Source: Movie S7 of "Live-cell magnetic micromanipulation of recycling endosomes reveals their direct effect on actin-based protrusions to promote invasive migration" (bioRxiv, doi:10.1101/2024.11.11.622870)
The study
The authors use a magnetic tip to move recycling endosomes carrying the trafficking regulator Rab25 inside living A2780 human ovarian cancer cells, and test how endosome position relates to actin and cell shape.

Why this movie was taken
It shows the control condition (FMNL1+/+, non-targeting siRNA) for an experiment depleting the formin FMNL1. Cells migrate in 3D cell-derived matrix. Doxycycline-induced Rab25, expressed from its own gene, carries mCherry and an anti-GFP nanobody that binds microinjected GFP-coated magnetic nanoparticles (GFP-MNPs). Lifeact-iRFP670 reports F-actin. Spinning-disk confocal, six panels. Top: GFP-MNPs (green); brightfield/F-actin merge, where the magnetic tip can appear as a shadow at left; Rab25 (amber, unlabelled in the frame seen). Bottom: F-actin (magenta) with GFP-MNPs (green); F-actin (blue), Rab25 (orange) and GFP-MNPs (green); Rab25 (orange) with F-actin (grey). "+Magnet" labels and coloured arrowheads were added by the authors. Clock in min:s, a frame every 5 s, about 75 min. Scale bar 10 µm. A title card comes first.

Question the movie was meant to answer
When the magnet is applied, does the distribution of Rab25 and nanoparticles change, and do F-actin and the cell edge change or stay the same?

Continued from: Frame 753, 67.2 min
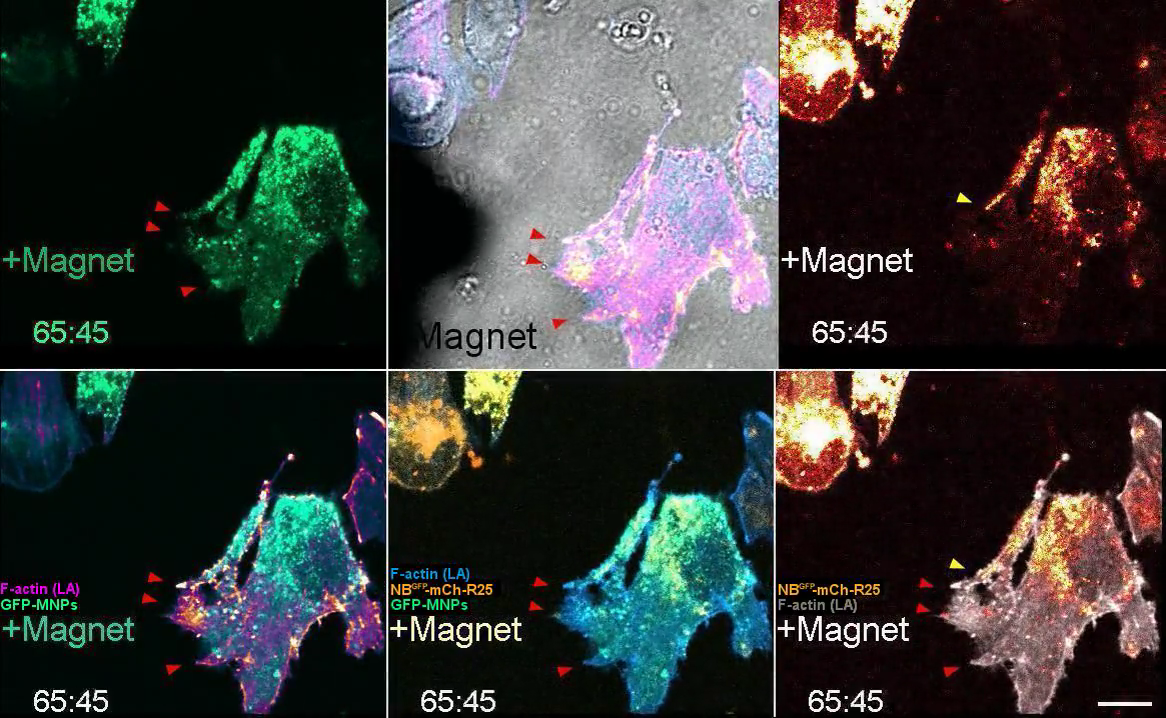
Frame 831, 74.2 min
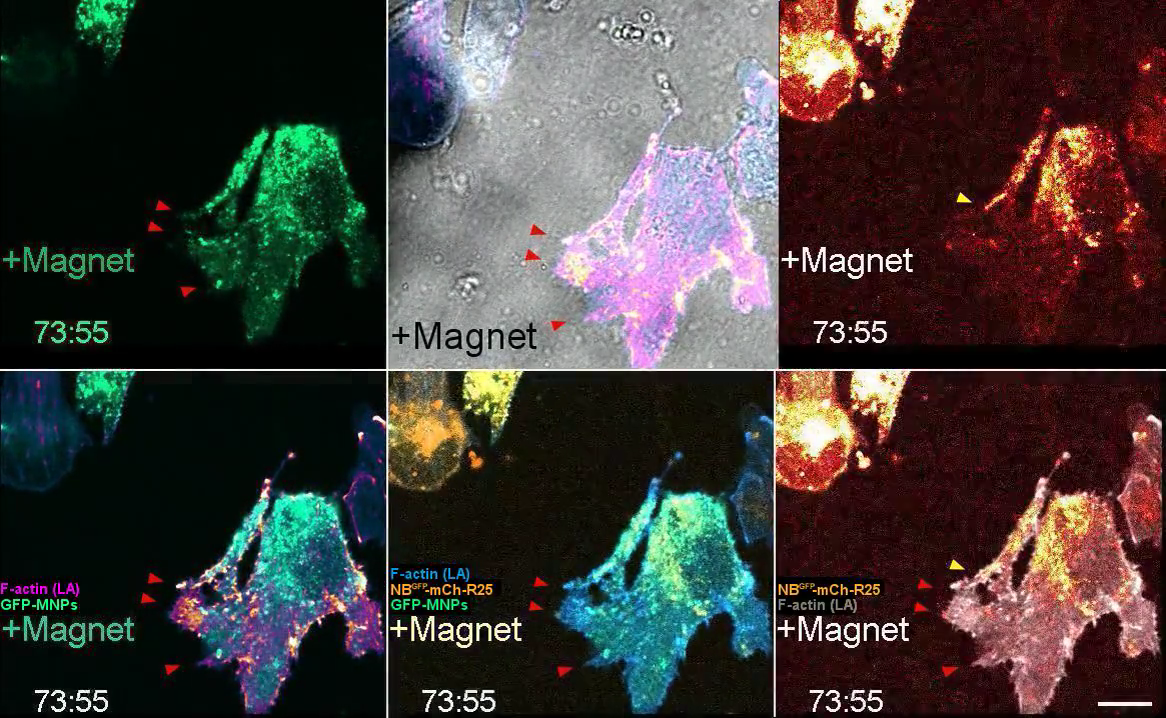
The cell keeps its shape and Rab25 layout as the magnetic tip backs away, giving a longer weak-field test than the brief repositioning before it. The shadow shrinks from the gap by 67:00, and from 68:30 it covers only the neighbour, so the pull is probably weaker but not gone.

For more than five minutes after that, Rab25 stays dense beside the slit and streaked down the flank strand to its tip, and GFP-MNPs keep the same layout; Rab25's share in the gap-facing half slips by no more than one or two percentage points. Motors, tethering or confinement in the strand probably help hold the endosomes, though a residual field could contribute. Persistence says little about the magnet by itself, because a gap-sided Rab25 pool was present before the label and a flank streak was visible as soon as it appeared. The mCherry background also rises by the last frame, so faint Rab25 in the lobes is not evidence of delivery.

Lifeact's patch in the first lobe persists but loosens slightly, while the lobe edges and rear cortex move by less than about a micrometre. The slit beside the strand seems to widen, perhaps under tension. Rab25's gap-sided layout is therefore visible, but magnet-driven protrusion is not.

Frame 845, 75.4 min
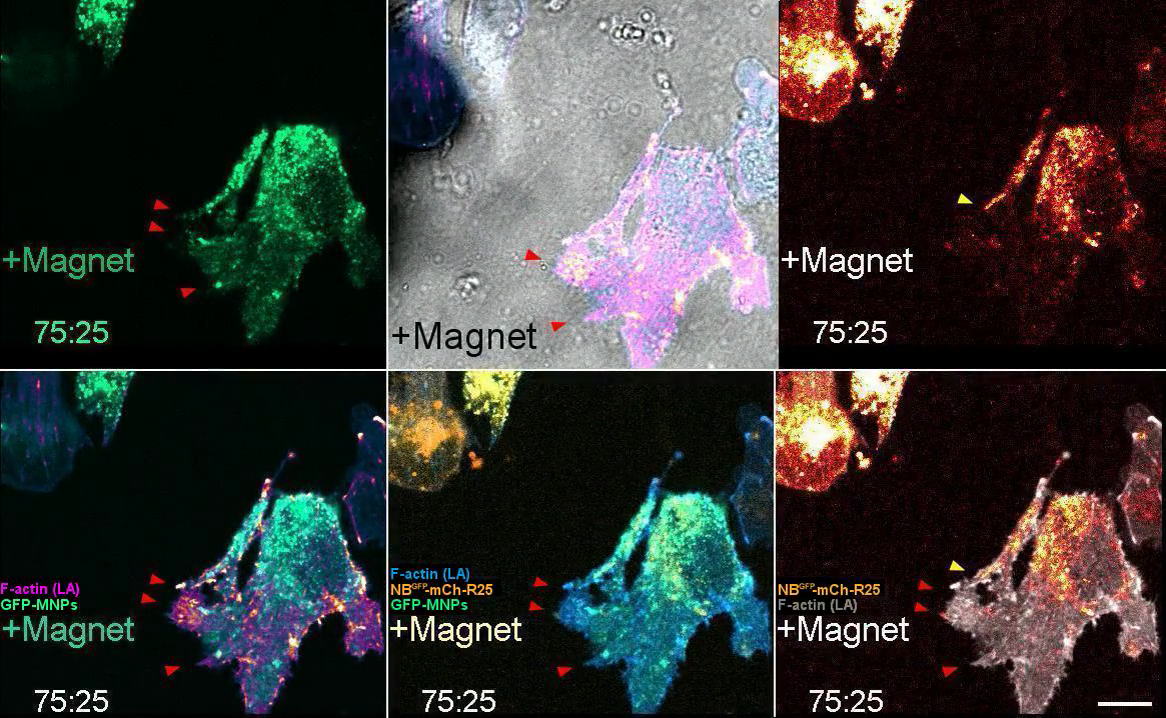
The cell ends the recording much as it was, with its gap-sided Rab25 layout intact. The magnetic tip moves slightly closer again rather than staying withdrawn: from about 74:30 its shadow enlarges over the neighbour and spreads a few micrometres into the near edge of the gap, so this last minute no longer extends the weak-field test. Over these 90 s, Rab25 stays dense beside the slit and streaked to the strand's tip, and GFP-MNPs keep their layout.

As the mCherry background falls again, the Rab25 haze in the front lamella fades with it, supporting the earlier caution. A few puncta near the first marked lobe remain, so a small endosome pool is probably there, but its origin is unknown.

Lifeact's patch dims but persists in that lobe, and the front edges and rear cortex do not measurably move. Across the movie, Rab25's share in the gap-facing half of the body rose from about two thirds to three quarters, mostly between 28:00 and 48:00, when the tip's shadow was intermittent and had barely entered the gap, and it did not rise further when the tip came closest. Shifting focus and slow ongoing migration prevent this cell alone from showing that the magnet drove actin assembly or protrusion.

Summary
Rab25-positive recycling endosomes normally travel on motors along microtubules, while actin assembly advances the front and actomyosin probably retracts the rear. Here, nanobody-bound nanoparticles add a possible external force on the endosomes. By the in-frame clock, the cell was already spreading and retracting over its first five minutes, before the magnet label, with Rab25 mostly behind and on the gap-facing side of the nucleus. The view dropped to a lower plane as the label and the tip's shadow appeared at about 05:35, blurring the baseline.

Relative to the matrix, the marked lobe then advanced by about 4 µm by 18:30, and the unmarked lobe pointing away from the rear by about 3 µm. The margin at the second arrowhead gained only about 1 µm, around 22:00. The rear drew in by about 6.5 µm between 05:45 and 26:45 and about 6 µm more by the end, so the cell shortened. An F-actin patch stood out in the first lobe from 43:55, in one step with a focal change. The tip's shadow came and went over the neighbour, faced the lobes from about 49:00 to 67:00, and was closest at about 63:15.

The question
The movie answers partly. Rab25 does shift modestly: the gap-facing half of the cell body held about 67% of it just before the magnet, the same until 26:10, then 75% by 47:40 and little change afterwards. The GFP-MNPs shifted slightly too, from about 57% to 64%. The flank streak was visible from 05:45 and its share of Rab25 did not grow. Most of the shift came while the shadow was intermittent and barely in the gap, and none came at the closest approach. Few particles lay in the lobes, with no preference for the lobe facing the tip. F-actin and the edge also change, but early outgrowth was no faster than before the magnet, an unmarked lobe grew too, and lobe edges barely moved when the tip was closest. This cell shows change under the magnet label without establishing its cause.

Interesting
1. Rab25's gap-sided layout changed by only a couple of percentage points over the six minutes that the tip was withdrawn. Motors, tethering, confinement, or simply the nucleus lying against the far flank may hold it. I am fairly sure of the persistence, less of its cause. Tests: full magnet removal with z-stacks, nocodazole, and the same cell geometry without particles.

2. The body retracted while the flank strand stayed extended, its rear end joined to the trailing fibre and a slit open beside it by 26:45. The strand may be an adhesion-anchored, tension-bearing remnant that also holds Rab25. I am fairly sure of the shape change and unsure of the tension. Tests: laser-cut the strand, image paxillin and microtubules, inhibit myosin II.

3. The first marked lobe was rich in F-actin from about 13:00 onward, dimmed, then showed a lasting patch after 43:55 without clear outgrowth, where Rab25 was sparse. Assembly may be balanced by retrograde flow, or the lobe may be thickening into the new plane. I have low to moderate confidence. Tests: actin speckle or FRAP imaging in z-stacks, with FMNL1 and Arp2/3 inhibited separately.

